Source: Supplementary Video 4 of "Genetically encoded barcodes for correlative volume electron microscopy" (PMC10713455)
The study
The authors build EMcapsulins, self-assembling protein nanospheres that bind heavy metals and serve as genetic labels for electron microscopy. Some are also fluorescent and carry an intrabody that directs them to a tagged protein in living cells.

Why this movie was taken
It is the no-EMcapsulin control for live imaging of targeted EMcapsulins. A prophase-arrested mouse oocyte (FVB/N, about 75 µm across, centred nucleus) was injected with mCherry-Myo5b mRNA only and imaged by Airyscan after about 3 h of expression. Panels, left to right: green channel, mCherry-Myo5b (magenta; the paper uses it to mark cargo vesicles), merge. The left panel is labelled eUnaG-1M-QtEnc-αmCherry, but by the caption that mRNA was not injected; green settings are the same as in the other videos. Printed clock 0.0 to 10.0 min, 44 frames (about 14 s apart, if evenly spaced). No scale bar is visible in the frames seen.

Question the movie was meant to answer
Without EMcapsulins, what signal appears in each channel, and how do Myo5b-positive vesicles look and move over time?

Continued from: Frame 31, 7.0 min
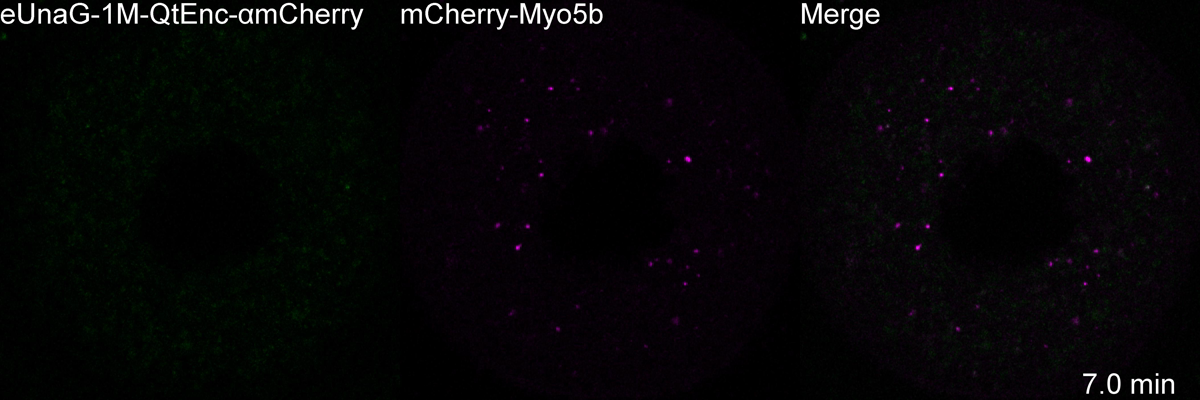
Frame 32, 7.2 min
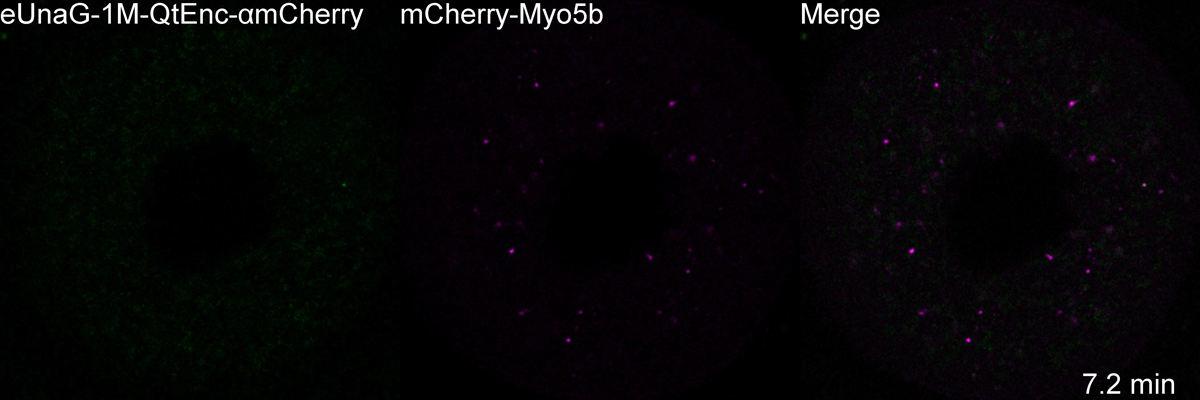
The oocyte mostly shifts its Myo5b carriers through focus over this step rather than sending them far. The brightest one, toward the periphery, dims and blurs within about 1 µm, while a farther-out diffuse patch on the same side becomes a compact bright body almost in place. Such opposite changes fit vesicles or clusters moving in depth, since bleaching or display scaling would not brighten one and dim the other.

On the opposite side of the nucleus, one carrier holds its place but blurs. A neighbour dims about 2 µm outward, and the brightest there moves roughly 1.5 µm outward, so any shared drift is uneven. The upper-edge row is reduced to one diffuse body, and the loose group at the lower edge thins, leaving an elongated punctum at the envelope. Net outward flow is still not evident.

The green spot stays within about 1 µm, overlapping a dim mCherry spot, while the brightest carriers lack green partners, again favouring a slow autofluorescent granule over bleed-through.

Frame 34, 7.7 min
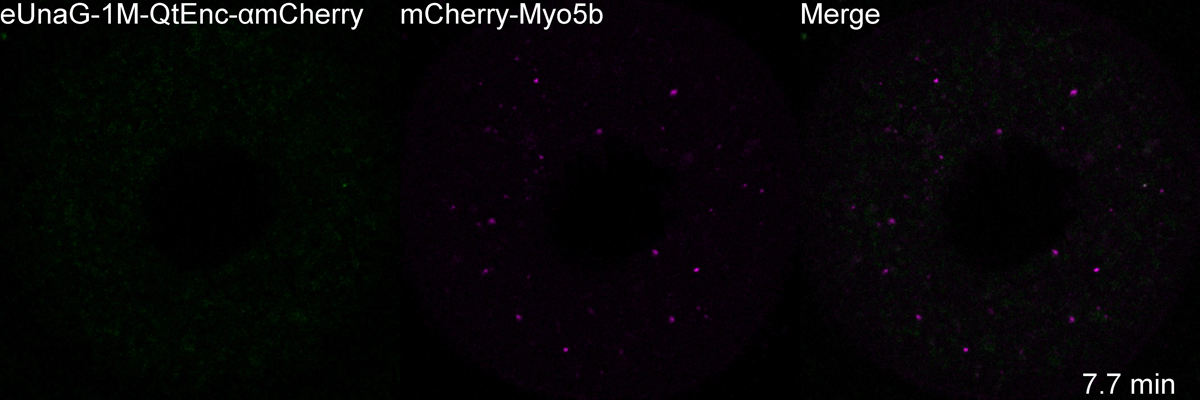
The oocyte keeps several Myo5b carriers traceable while others pass through focus. The brightest ones toward the periphery, above and below the nucleus, each move about 2 µm outward, the lower one almost entirely by 7.5 min before stopping. These short steps, at 0.15 µm/s or less, could be motor-driven or passive drift. Other carriers creep or jitter, so a cell-wide outward flow remains unproven.

Beside the nucleus, one carrier holds until 7.5 min, then is lost as a bright body appears about 6 µm away. A run is possible, but a diffuse patch was already at the new site, so refocusing or cluster tightening is likelier. The upper-edge body similarly fades and then sharpens within about 1-1.5 µm, while a carrier on the other side brightens and then blurs. Next to that body the nuclear notch narrows and deepens to about 4 µm by 7.7 min, a larger indentation than before, perhaps pressed in by the active cytoplasm.

The green spot and its dim mCherry partner shift together by about 0.5 µm and return, supporting one shared structure, probably an autofluorescent granule. The brightest carriers still lack green partners.

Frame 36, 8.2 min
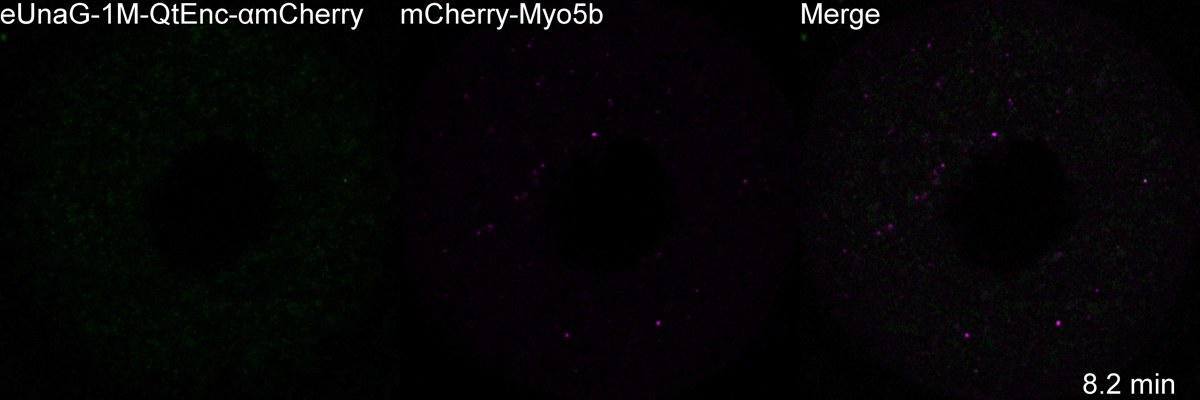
The oocyte loses most of its bright Myo5b carriers from the optical section, largely by fading near their sites rather than running away. Peripheral carriers above the nucleus stay within about 2 µm, then dim, and one at the lower nuclear edge fades almost in place. Vesicles moving in depth would explain this. A slight focus shift could contribute, but bleaching alone would not, because the upper-edge carrier becomes the brightest while shifting only 1-2 µm.

Below the nucleus, a bright carrier is lost at 7.9 min, and one reappears about 3 µm away by 8.2 min, by return to focus or new arrival. Its neighbour first drifts about 1.5 µm sideways, then probably moves about 3 µm nucleus-ward, at about 0.2 µm/s. The small puncta beside the nucleus blur and then reappear as a loose group, but exact identities are uncertain. Net outward flow is still not evident.

The green granule and its dim mCherry partner stay together within about 1 µm, while the brightest carriers lack green partners.

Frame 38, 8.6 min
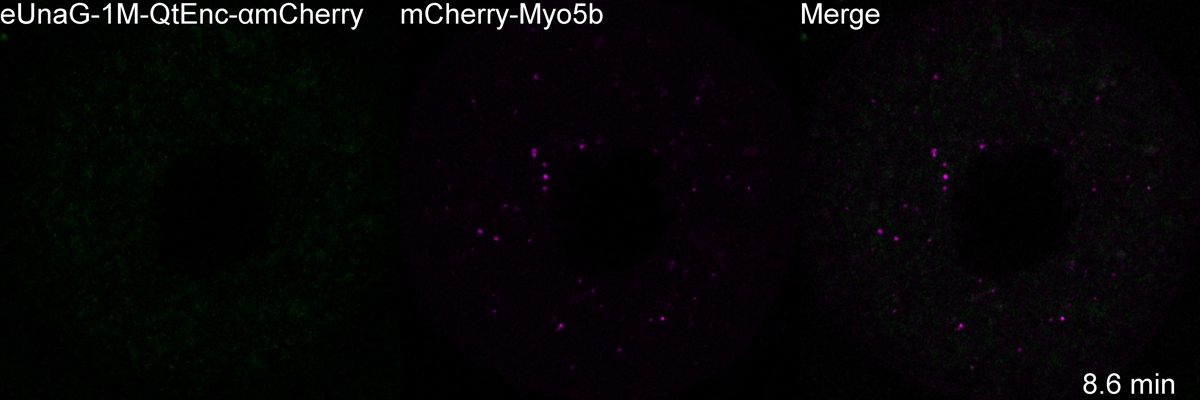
The oocyte refills the optical section with Myo5b carriers, so the loss at 8.2 min was probably mostly vesicles moving out of focus, and bleaching cannot explain it. By 8.6 min three evenly spaced puncta and a close pair line the nuclear side where the dim loose group lay. They are bright in the merge too, so display scaling alone cannot explain them; vesicles probably entered focus or regrouped.

Farther out, a diffuse patch becomes the brightest carrier at 8.4 min, then dims within about 1 µm. A neighbour may run about 6 µm outward from 8.4 to 8.6 min, near 0.45 µm/s, but its identity is uncertain. The upper-edge carrier barely moves at first, then shifts about 3 µm along the envelope while dimming. Below the nucleus, one spot resolves into two, then becomes one with a faint tail, as a loose or tilting cluster would.

The nuclear notch persists at about 3 µm deep. The green granule fades by 8.6 min while its dim mCherry partner remains, perhaps because its weaker green signal is lost first with depth.

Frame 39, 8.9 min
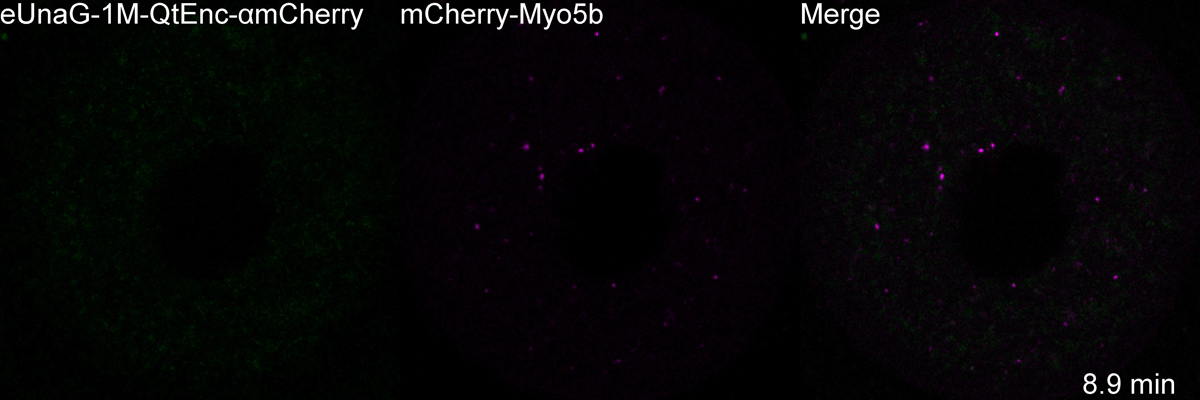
The oocyte holds its perinuclear Myo5b carriers together over this 14-second step while many elsewhere change focus. The three evenly spaced puncta beside the nucleus keep their order and shift roughly 1 µm away from it; the middle one stays bright while its neighbours dim. The close pair just beyond them becomes one compact body almost 2 µm farther out. This shared motion suggests local drift or a connected actin mesh rather than independent runs, with each carrier changing depth separately. Another carrier farther out also moves about 1 µm outward, but the upper-edge carrier moves slightly nucleus-ward, so a cell-wide outward flow is still unproven.

That upper-edge carrier gains a compact neighbour where a diffuse patch lay, probably by refocusing. Below the nucleus, the bright body with a tail is lost and another carrier dims and spreads within about 1.5 µm, while new puncta appear peripherally above.

The envelope notch keeps its depth of nearly 3 µm. The bright carriers still lack clear green partners.

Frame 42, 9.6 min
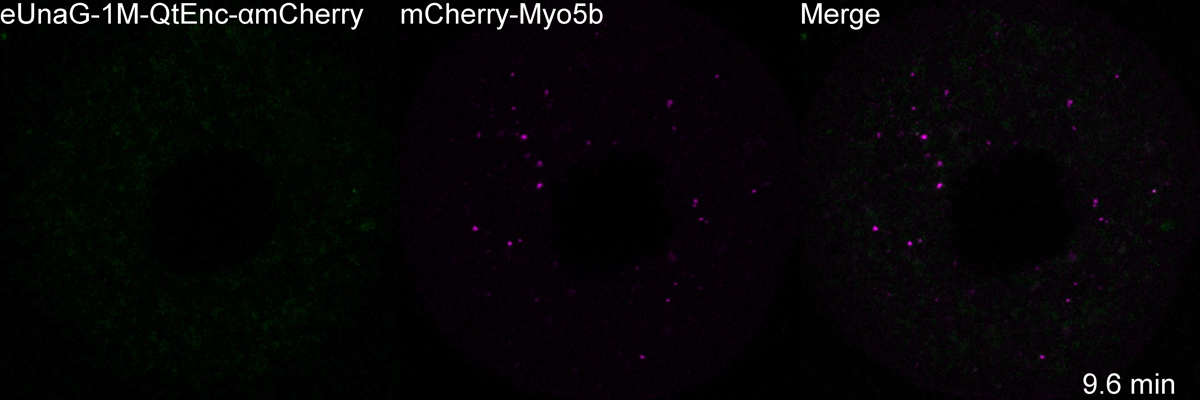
The oocyte continues to hold many Myo5b carriers near their sites while moving them through focus. The compact body beside the nucleus shifts about 2 µm outward by 9.1 min, blurs at 9.3 min, then sharpens into one of the brightest carriers at 9.6 min within about 1 µm. That sequence favours a vesicle cluster changing depth over departure and replacement. Two puncta remain along the adjacent nuclear side, within about 1 µm of the earlier row. The upper-edge pair holds until 9.1 min, then breaks up and largely disappears.

Above the nucleus, two carriers creep about 2.5-3 µm, partly nucleus-ward, at about 0.1 µm/s or less, more like drift than motor runs and against a uniform outward flow.

A green spot returns on the dim peripheral mCherry spot, which stayed visible without it, and both shift about 1 µm together by 9.6 min. This supports one autofluorescent granule whose green signal fades first with depth, rather than bleaching. The brightest Myo5b carriers still lack green partners.

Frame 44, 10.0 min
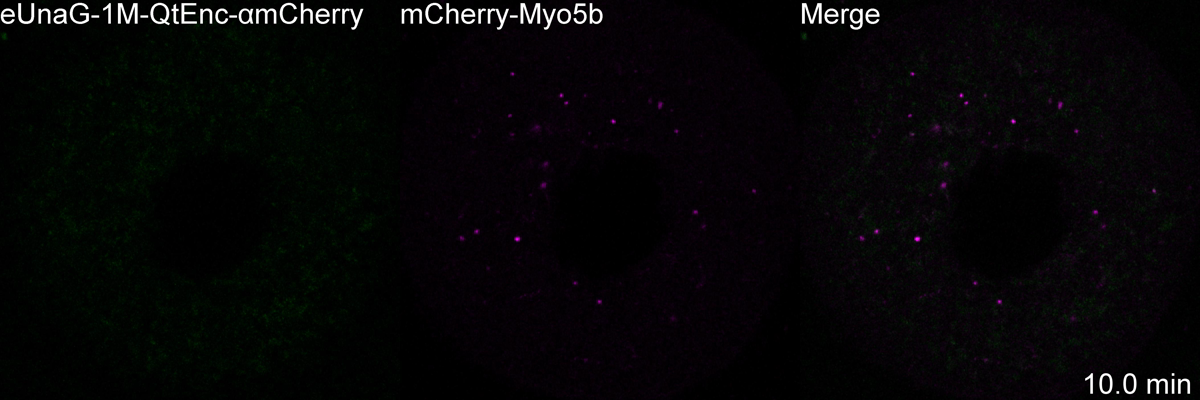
The oocyte ends the movie still moving Myo5b carriers through focus and over short, mixed paths. Beside the nucleus, the brightest body blurs by 9.8 min within about 1.5 µm, then drifts about 3 µm while diffuse, mostly around the nucleus rather than outward, as a defocusing or loosening cluster would. The two nuclear-side puncta hold within about 1 µm and dim by 10.0 min, so their retention now spans several time points.

Farther round that side, a close pair separates from about 1.5 to 3 µm. The brightest carrier at 10.0 min either moved about 3 µm nucleus-ward, near 0.2 µm/s, or is its faint companion coming into focus. On the opposite side, a double punctum becomes one compact spot, then dims. Cell-wide outward flow is never established.

The green granule holds at 9.8 min and fades by 10.0 min while its dim mCherry partner stays put. The bright Myo5b carriers lack clear green partners to the end, so without EMcapsulins the green channel shows only weak, probably endogenous background.

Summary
In this prophase-arrested oocyte, mCherry-Myo5b marks a changing population of vesicles and vesicle clusters around an intact, central nucleus that excludes the motor. In earlier oocyte work, myosin Vb drives Rab11a vesicles along an actin network toward the plasma membrane (PMC5187413). Here about half of the brighter carriers stayed within 1.5 µm from one 14-second time point to the next, far more than chance, while most dim puncta were seen only once. Some carriers lingered for minutes, jittering, creeping or changing focus, and one nuclear-side site stayed occupied from 7.0 to 10.0 min. Groups beside the nucleus loosened at 3.5-4.0 min, formed a row at 6.3-6.5 min, partly vanished by 6.8 min and formed again by 8.6 min. Neighbours sometimes shifted together, as at 4.2-4.7 and 7.0 min, probably through streaming or a shared actin mesh. Possible runs reached about 0.4-0.5 µm/s, but identities were uncertain. Bright carriers largely left the section by 1.4 min and again by 8.2 min, then returned, so vesicles crossing focus explain much of the turnover. No net outward flow was established.

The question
The movie answers the channel question clearly for this oocyte. Without EMcapsulins, the green channel shows weak cytoplasmic grain and a few small spots, mainly one granule that reappears near the same place from 0.0 to 10.0 min, probably autofluorescent. At Myo5b carriers the green signal rises on average by only about 2% of the displayed mCherry signal, too little to see on any one of the brightest carriers, so bleed-through is at most slight. In the companion EMcapsulin video (Supplementary Video 5), the same measure at bright carriers is about 19 times higher. The mCherry channel shows discrete puncta over a faint haze throughout.

Movement is answered only partly. Traceable carriers move about 1 µm per step in mixed directions; any average outward drift is about 0.1 µm per step or less and depends on how far apart puncta may be linked. Sampling of one thin section every 14 seconds would miss fast runs. Carriers were retained somewhat more often with EMcapsulins (65% against 51% per step), but one oocyte of each cannot show an effect.

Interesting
First, bright carriers are almost absent in the outermost 8-9 µm beneath the plasma membrane, and the Myo5b haze falls toward the periphery, although earlier work reports myosin Vb accumulating at the cortex (PMC7054987). Cortical vesicles may be smaller, lose the motor or fuse quickly; overexpression may also favour inner clusters. Confidence is fairly high for the pattern in this section, low for its cause. Fast volumetric imaging with Rab11a and membrane markers, at several mRNA doses, would test this.

Second, neighbouring carriers sometimes move together, then differently. They may share a moving actin mesh. Confidence is low to moderate. Co-imaging actin and inert beads, with and without actin disruption, would separate streaming from motor runs.

Third, the nuclear envelope changes outline while the nucleus stays roughly central. A notch at its upper edge, mostly 1-2 µm deep until 5.6 min, is about 2.5-3 µm deep from 5.8 min, reaches about 4 µm at 7.7-7.9 min and then becomes shallower. Actin-driven forces could deform it, but focal shifts contribute. Confidence is moderate for deformation, low for cause. A lamin or envelope marker imaged in three dimensions, with formin or Myo5b inhibition, would test this.

